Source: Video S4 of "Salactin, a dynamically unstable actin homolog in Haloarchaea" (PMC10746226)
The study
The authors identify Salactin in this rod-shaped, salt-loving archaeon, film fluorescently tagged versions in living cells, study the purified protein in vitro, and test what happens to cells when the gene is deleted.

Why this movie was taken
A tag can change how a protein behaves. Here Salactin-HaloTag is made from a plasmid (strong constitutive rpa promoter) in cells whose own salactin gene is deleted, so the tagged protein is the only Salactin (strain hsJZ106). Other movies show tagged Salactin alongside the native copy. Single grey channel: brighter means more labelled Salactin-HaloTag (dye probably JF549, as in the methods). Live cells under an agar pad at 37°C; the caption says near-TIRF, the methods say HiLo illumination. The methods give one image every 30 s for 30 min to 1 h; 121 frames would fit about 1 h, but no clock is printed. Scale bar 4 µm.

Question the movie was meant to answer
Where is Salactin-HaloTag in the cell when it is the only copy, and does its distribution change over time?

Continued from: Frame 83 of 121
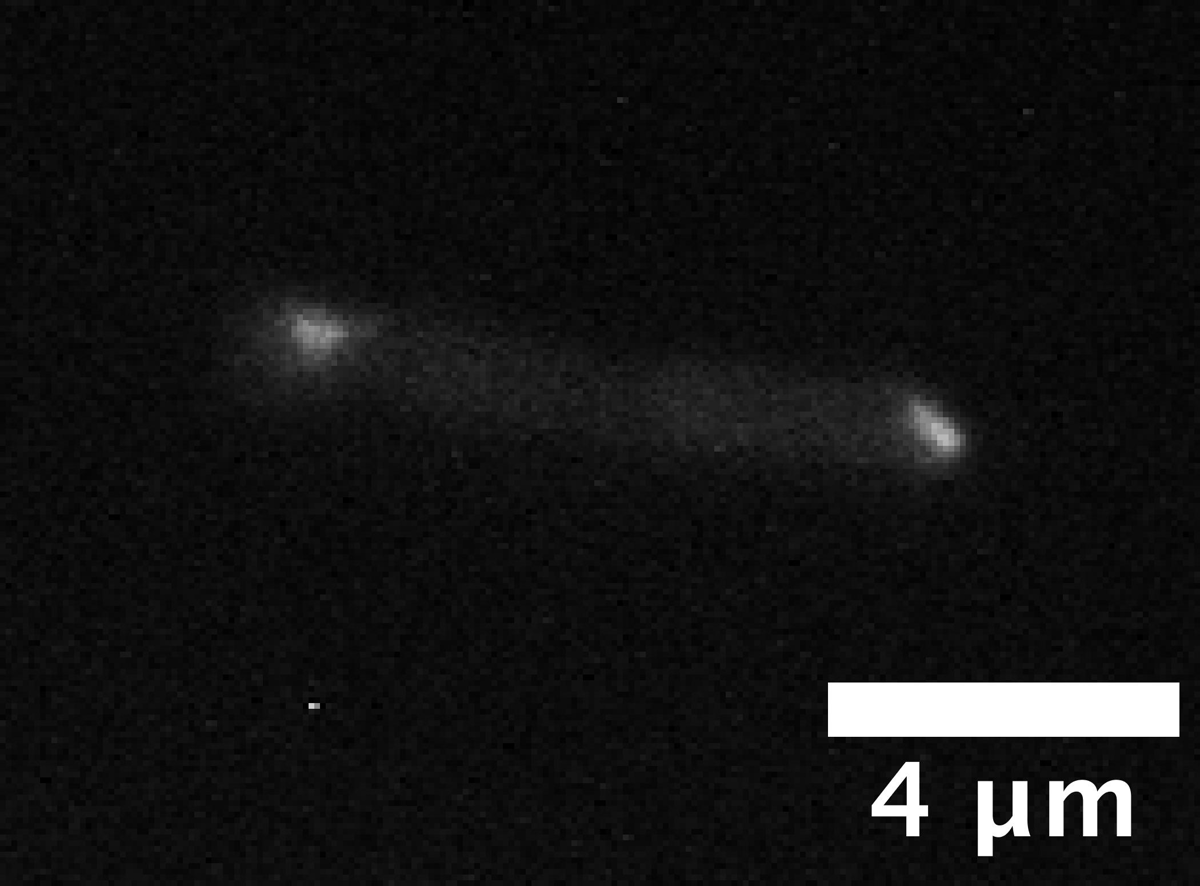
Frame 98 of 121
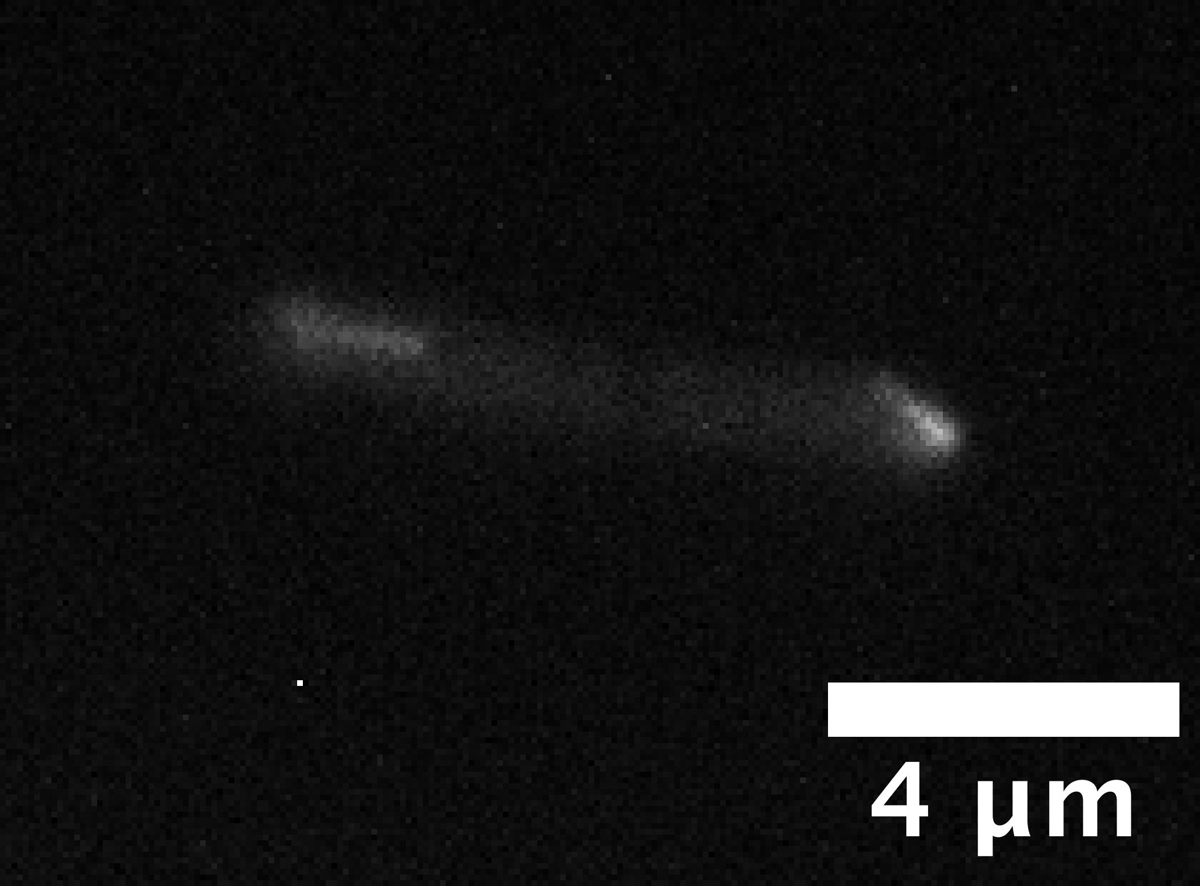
Salactin at the opposite pole collapses and regrows, and faint Salactin structures now appear away from the poles. Early on, that pole's short filament, about 1.3 µm, falls to a faint focus within one to two frames. The brighter pole dims too, and haze along the whole cell rises. This rise is among the largest of the movie so far and is too strong for simple blurring, so both ends have probably released subunits into the shared pool. Within three frames both foci are brighter again and the haze is falling, so subunits have probably been recaptured.

As the haze rises, two dim patches, each under 1 µm, appear near midcell. One lies about 3.2 µm from the brighter pole, on the side where its long filament once ran, and persists for about seven frames. The other lies about 4 µm from that pole, just across midcell, and lasts about three. Nothing visible joins them to a pole. They may be unanchored new polymer, nucleated while free subunits are plentiful, or detached fragments or parts of filaments outside the illuminated layer.

The opposite pole's focus then grows from about 0.7 to 1.9 µm over nine frames, about 0.25 µm per minute at 30 s per frame. The brighter pole, at first a compact focus, rebuilds a rod of about 1.3 µm.

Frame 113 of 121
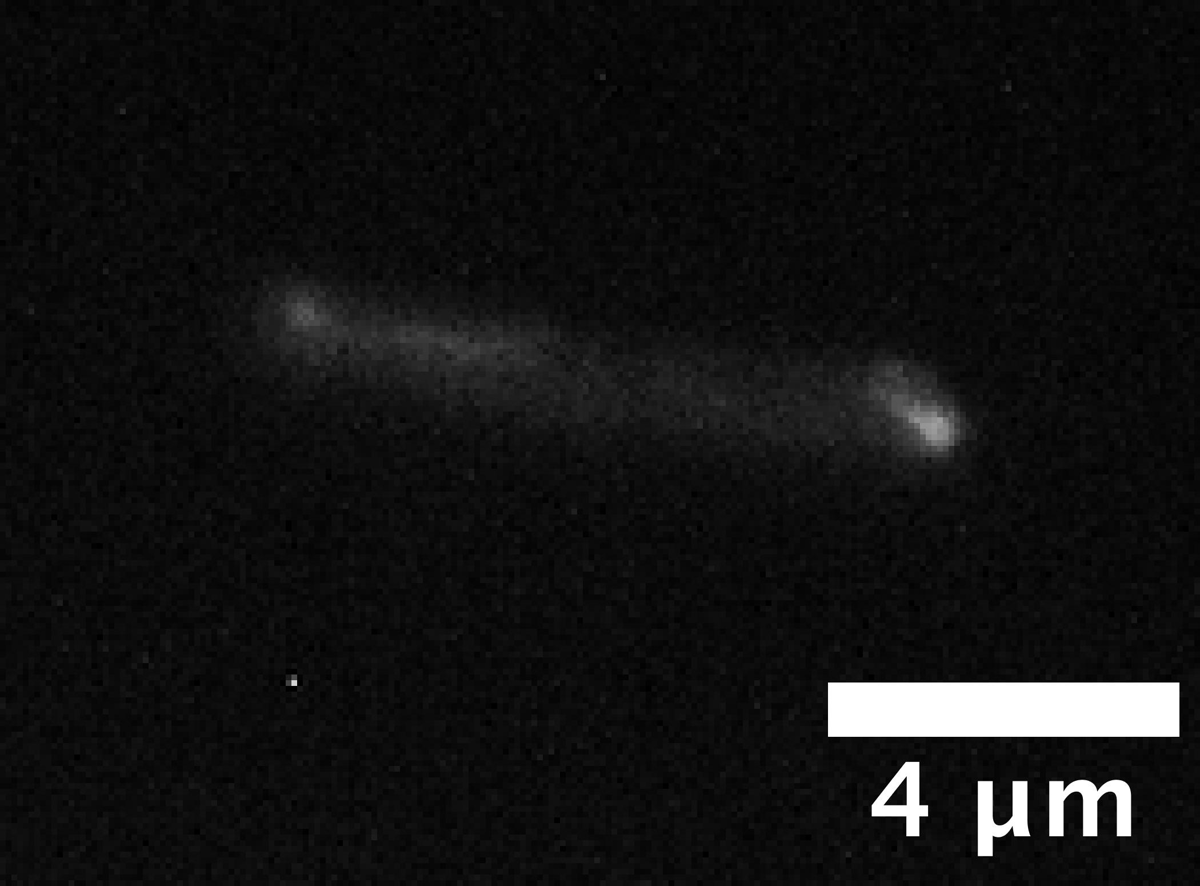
Salactin at the opposite pole now builds that pole's longest filament, so neither end is restricted to short polymer. Its streak extends from about 1.9 µm to a sharp line of 2.7 µm, then to roughly 3 µm. At 30 s per frame this averages about 0.15 µm per minute, somewhat slower than in the preceding minutes. The line blurs for several frames early on, but a faint extension persists, so the filament probably left focus rather than collapsed and regrew.

Meanwhile, the brighter pole's rod shrinks to a dim patch while haze rises in its half of the cell, then brightens and lengthens to about 1.2 µm as that haze falls. This again suggests release and recapture of subunits, although focus may contribute. The two poles are out of step, favouring local control.

A narrow dim notch crosses the haze at midcell, halfway between the poles, and the haze on its two sides rises and falls partly separately. It may be a forming division site that slows exchange between the halves, but no constriction is resolved and Salactin alone cannot show a septum.

Finally, the long filament dims just inside its polar focus while its inner part stays visible. It may be breaking or detaching there, or arching out of the illuminated layer.

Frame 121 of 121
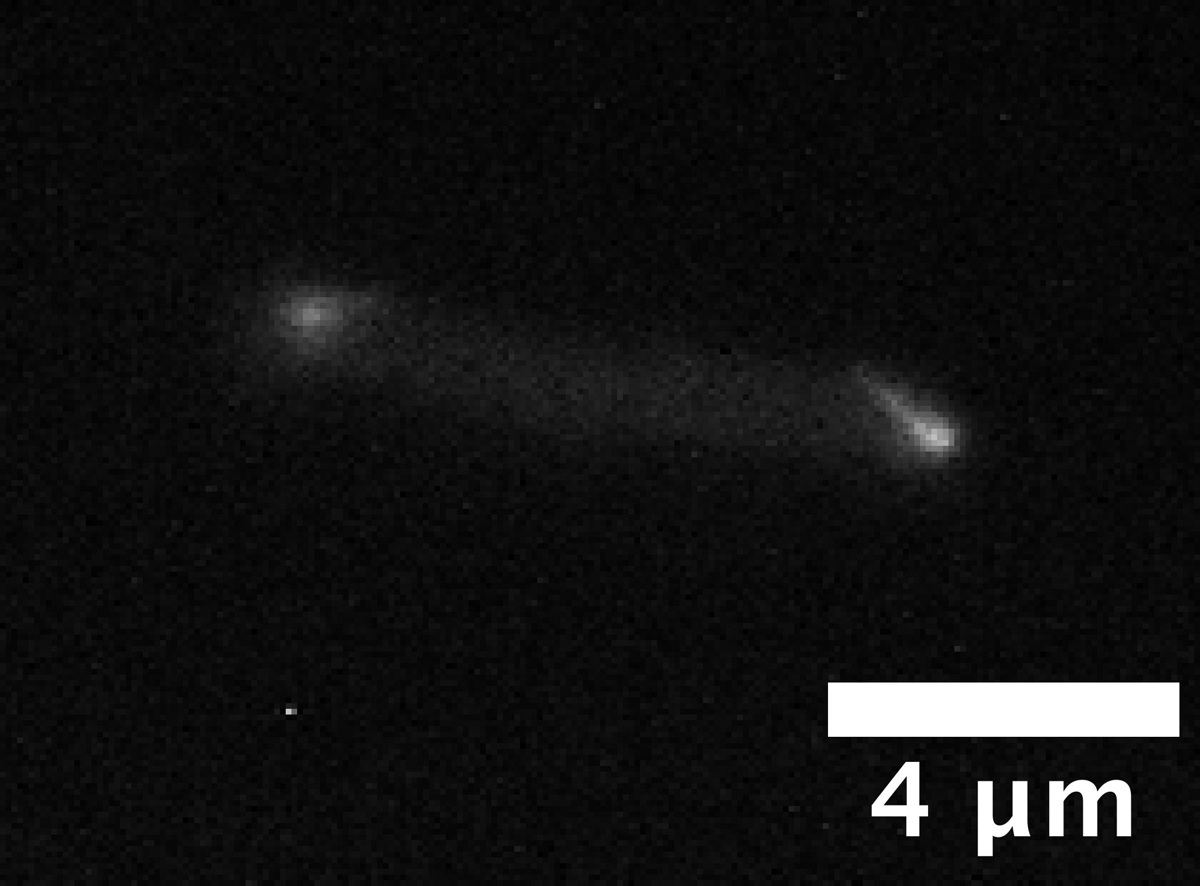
The opposite pole's long Salactin filament is now lost, and the protein gathers again at both poles. The filament, still about 3 µm long one frame in, is gone by the next frame, leaving a polar focus under 1 µm. About 2 µm disappears within 30 s if frames are 30 s apart, at least 4 µm per minute, after more than ten minutes of growth. Haze first stays highest in the filament's own half of the cell, then rises in the other half two to three frames after the loss. That lag is slower than free subunits should need, so short fragments, or slow exchange past the midcell notch, may hold the material back; the change is close to the noise. The earlier gap beside the focus could mean that the filament broke and the unanchored piece fell apart, but arching out of the illuminated layer could also have caused it.

The haze nearest the surviving focus then fades as that focus brightens and puts out a short tip, to about 1 µm. The brighter pole's rod fluctuates near 1.2 µm and extends a thin tip. Recapture of subunits is likely, though focus may contribute.

Across the movie, Salactin-HaloTag as the only copy stays mainly at the poles and repeatedly grows and shortens there. This fits dynamic instability, but one cell cannot show that the tag leaves the dynamics unchanged.

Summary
In this *Halobacterium salinarum* cell, Salactin-HaloTag behaves like a dynamic polymer rooted at both poles. Filaments extend slowly toward midcell, shorten abruptly and usually leave a polar remnant from which polymer reappears. Times assume 30 s per frame.

At 0 min, Salactin forms a bright streak at one pole and a dimmer one at the other. The brighter pole's filament reaches about 3.2 µm, then loses about half its length within one frame near 7.5 min. A second long filament there reaches about 3.1 µm and collapses in one frame near 23 min. The dimmer pole cycles repeatedly on its own schedule: short filaments of about 1.2–1.7 µm grow and are lost within one or two frames at about 5, 13, 18, 31, 39 and 43.5 min. It then grows to about 3 µm by 56 min and loses that filament within one frame, at 57 min. Short tips are extending again at 60 min.

Growth is typically 0.1–0.3 µm per minute. The long filaments are lost at 3–4 µm per minute or more, at least ten times faster, and frame spacing limits the estimate. Midcell haze tends to rise in the frame of a collapse and fall again within a minute or two, while total signal stays nearly level. Blur does not reproduce this, so subunits are probably released and recaptured. ATP-driven dynamic instability is the likely mechanism. Nucleotide state was not observed, and relatives differ: R1 ParM is dynamically unstable but pSK41 ParM treadmills (PMC4911067).

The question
As the only copy, Salactin-HaloTag is concentrated at both poles, with weak diffuse signal between them, and its distribution does change. Frames 1, 33, 53, 98 and 121 all show the polar pattern: streaks in 1, a short rod with a thin tip at the brighter pole in 33, compact foci in 53, a longer streak at the dimmer pole in 98, and a focus there again in 121. Growth and rapid loss are clearest around frames 4–16, 36–47 and 89–115. For this cell the answer is clear. In Video S3, tagged Salactin alongside the native copy also forms polar filaments that lengthen and shorten, some running past midcell, so the general behaviour does not need untagged subunits. It is only partial for the strain, because one cell cannot show how typical this is, and without untagged Salactin the movie cannot show that the tag leaves localization or dynamics unchanged.

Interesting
1. Polar Salactin usually survives when the inner filament disappears, and polymer reappears there. A polar anchor or nucleator could explain this. The pattern is well supported; the cause is a guess. Marking subunits with two sequential dyes could show where they add, and pull-downs could seek polar partners.

2. One pole holds more Salactin in nearly every frame, typically by about 40%, yet the dimmer pole builds an almost equally long filament late on. The poles may differ in age or filament number. Confidence is moderate, since tilt affects brightness. 3D imaging and following poles through divisions would test this.

3. Before its final loss, the dimmer pole's long filament dims just inside its polar focus, while its inner part briefly persists. It may have severed, with the unanchored piece then falling apart. Confidence is low, because arching out of the illuminated layer would look similar. Faster volumetric imaging, or laser-cutting filaments near the pole, could test whether detachment triggers disassembly.

4. The haze has a narrow dim notch exactly at midcell throughout, about 20% below its surroundings, and no polar filament crosses it. It could be an early division site. Confidence is low, because no constriction is resolved. A membrane dye with tagged FtsZ would test it.

